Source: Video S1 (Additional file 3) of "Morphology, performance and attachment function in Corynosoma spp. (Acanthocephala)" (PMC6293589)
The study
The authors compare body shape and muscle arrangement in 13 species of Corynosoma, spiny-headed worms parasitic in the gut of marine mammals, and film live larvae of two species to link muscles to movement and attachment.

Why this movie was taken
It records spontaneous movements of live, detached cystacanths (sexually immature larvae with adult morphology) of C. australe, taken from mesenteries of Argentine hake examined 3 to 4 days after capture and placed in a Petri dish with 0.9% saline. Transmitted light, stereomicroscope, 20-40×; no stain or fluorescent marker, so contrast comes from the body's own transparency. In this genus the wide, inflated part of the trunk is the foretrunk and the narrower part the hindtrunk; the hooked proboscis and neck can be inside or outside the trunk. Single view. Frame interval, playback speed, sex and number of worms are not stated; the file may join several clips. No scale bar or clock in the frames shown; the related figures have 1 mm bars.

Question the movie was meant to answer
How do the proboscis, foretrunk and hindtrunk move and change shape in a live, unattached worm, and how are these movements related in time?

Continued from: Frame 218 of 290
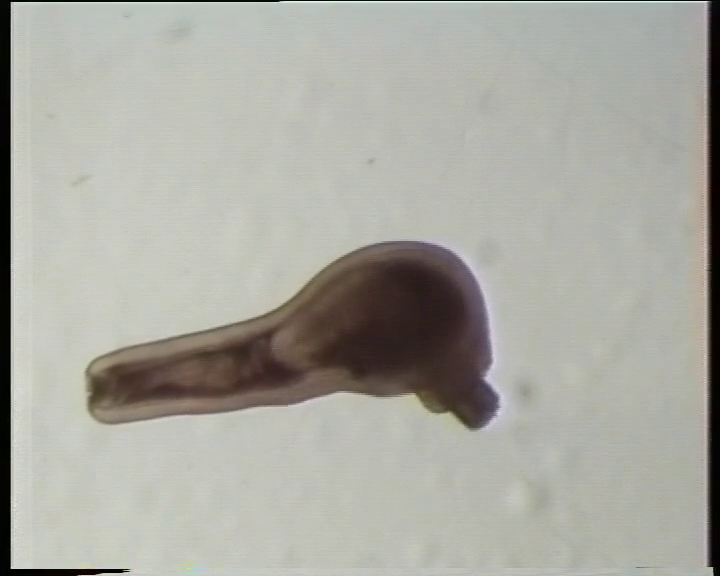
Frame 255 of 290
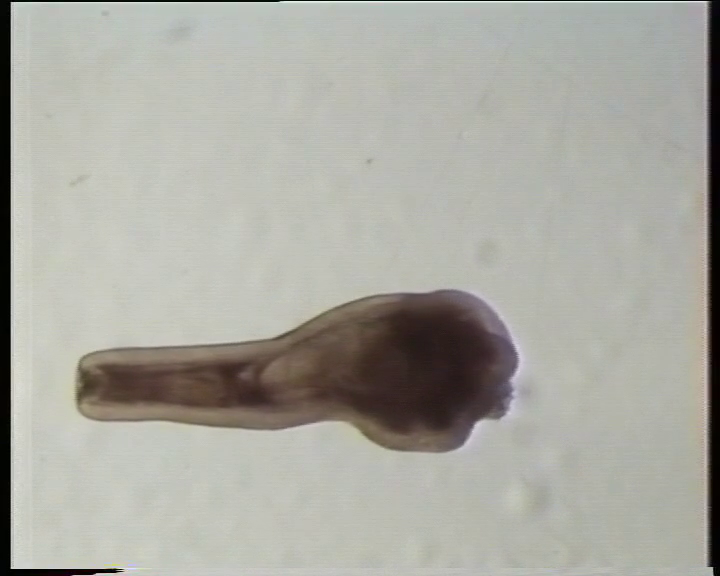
The worm straightens at the trunk junction and packs most of its remaining proboscis away, approaching its starting posture. The foretrunk swings into line with the hindtrunk, faster early on and then hardly at all, while the field stays still. Longitudinal muscle on the notched side has probably relaxed as opposing muscle and body-fluid pressure straighten the trunk.

The proboscis tip stays nearly in place while the foretrunk front advances around it, leaving only a ragged, probably hooked stub. So the wall enveloping the base contributes to withdrawal along with the retractors, and my earlier emphasis on inward pull alone was too narrow. Tip inversion still cannot be resolved.

Pale lobes swell beside the stub, first on the notched side and then on the hump side. Returning tissue and fluid probably fill them, with folds marking local muscle pull. The dense contents stay crowded forward, and faint strands in the paler zone behind could be receptacle retractors. The hindtrunk keeps its girth, again taking little part.

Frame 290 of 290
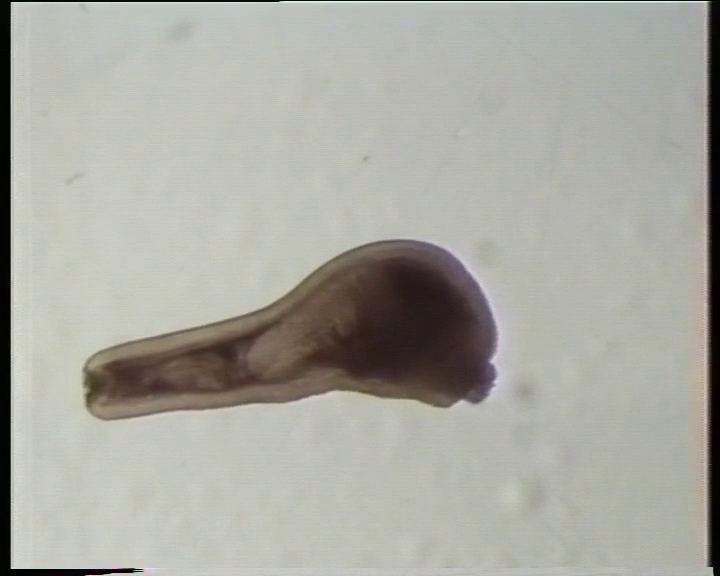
The worm first wraps its foretrunk wall almost completely around the proboscis stub, then flexes again and leaves withdrawal unfinished. Early in the interval the whole body edges forward by about four percent of its length in a still field. The lobes smooth out, and only a thin bristly rim of the stub shows beyond the rounded front, probably because the wall keeps advancing over it.

The foretrunk then swings toward the humped side while its front turns toward the notched side, fastest before mid-interval and almost stopping at the end. The hind tip hardly moves, so this is active. The lobe on the notched side flattens, the opposite wall swells into a smooth arch, and the body shortens slightly. Longitudinal muscle along the notched side has probably contracted, pushing fluid and tissue toward the hump. The dense contents shift that way too, with a fringed rear edge that may be stretched muscle or lemnisci.

The stub re-emerges as a compact knob, probably because the wall beside it drew back rather than through renewed eversion. The hindtrunk keeps its dark contents and girth. Across the movie, the foretrunk and junction flex with the proboscis in, out or nearly stowed, so bending is not tied to one proboscis state.

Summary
This Corynosoma cystacanth works as a muscular hydrostat: body-wall and retractor muscles act on enclosed fluid and tissue to reshape its two holdfasts, the hooked proboscis and spiny foretrunk. Times are frame numbers because real intervals are unknown. The dish or saline carries the worm passively through frame 14, near frame 82 and from 164 to 181. Its own movements start with the proboscis stowed: the foretrunk flattens by frame 42 while the hindtrunk loses dark contents, then rounds up as the trunk folds at its junction by frame 75. The foretrunk front divides from about frame 79 and extends a cone, and the proboscis emerges from its tip near frame 101, probably driven by receptacle contraction. Dark material refills the hindtrunk by frame 144. The cone shortens by frame 166, pauses, and gathers into a collar by 185 with the proboscis still out. The proboscis shortens by 200, becomes a stub by 218 and is almost covered by 265, after the trunk straightens. By frame 290 the worm has flexed again, with withdrawal incomplete.

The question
The movie answers this partly. The foretrunk changes most: it flattens, rounds and folds with the proboscis stowed (frames 17–81), extends a cone before the proboscis emerges (83–100), then rounds as the cone withdraws (144–185). The proboscis shortens only after its support has largely been gathered in (185–218), and the foretrunk wall then advances around it (218–265). The hindtrunk changes length and girth little, by about a tenth, but its dark contents leave before eversion and return after it, then stay through withdrawal. Bending occurs with the proboscis stowed, out or nearly stowed, so the two are not strictly coupled. Another film of C. australe cystacanths shows the same order over repeated cycles, including complete eversion and withdrawal. Unknown timing and possible rolling still leave speed and causation unresolved.

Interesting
1. The worm withdraws in two steps, support first and proboscis later (144–218). Neck or receptacle retractors may act separately from the proboscis inverter. In a host, this could pull the foretrunk against the gut while the hooks hold. I am confident of the order, which recurs in the other film, but much less of the muscles. Film many worms on soft gel with force sensors, and match movements to sectioned or phalloidin-stained muscle.

2. The hindtrunk may be a reservoir emptied to load the foretrunk for eversion. Its total light absorption falls by over a quarter before the cone forms, recovers by about 144–157 and stays high to the end. The other film shows a similar fall and recovery around two eversions. My confidence is moderate to high that contents move, because rolling should not change total absorption this much, but low that the transfer powers eversion. Two-view imaging with injected tracer beads and pressure recording would test it.

3. Eversion here was probably incomplete. The proboscis stays about twice as long as wide with a dark distal core, whereas fully everted ones are about three times (PMC5628790), or more in the other film, where they are pale to the tip. The core does not clearly lengthen as the proboscis shortens (185–200), so it is probably withdrawn largely whole at first; later tip inversion could be hidden. High-magnification tracking of individual hooks would settle this.

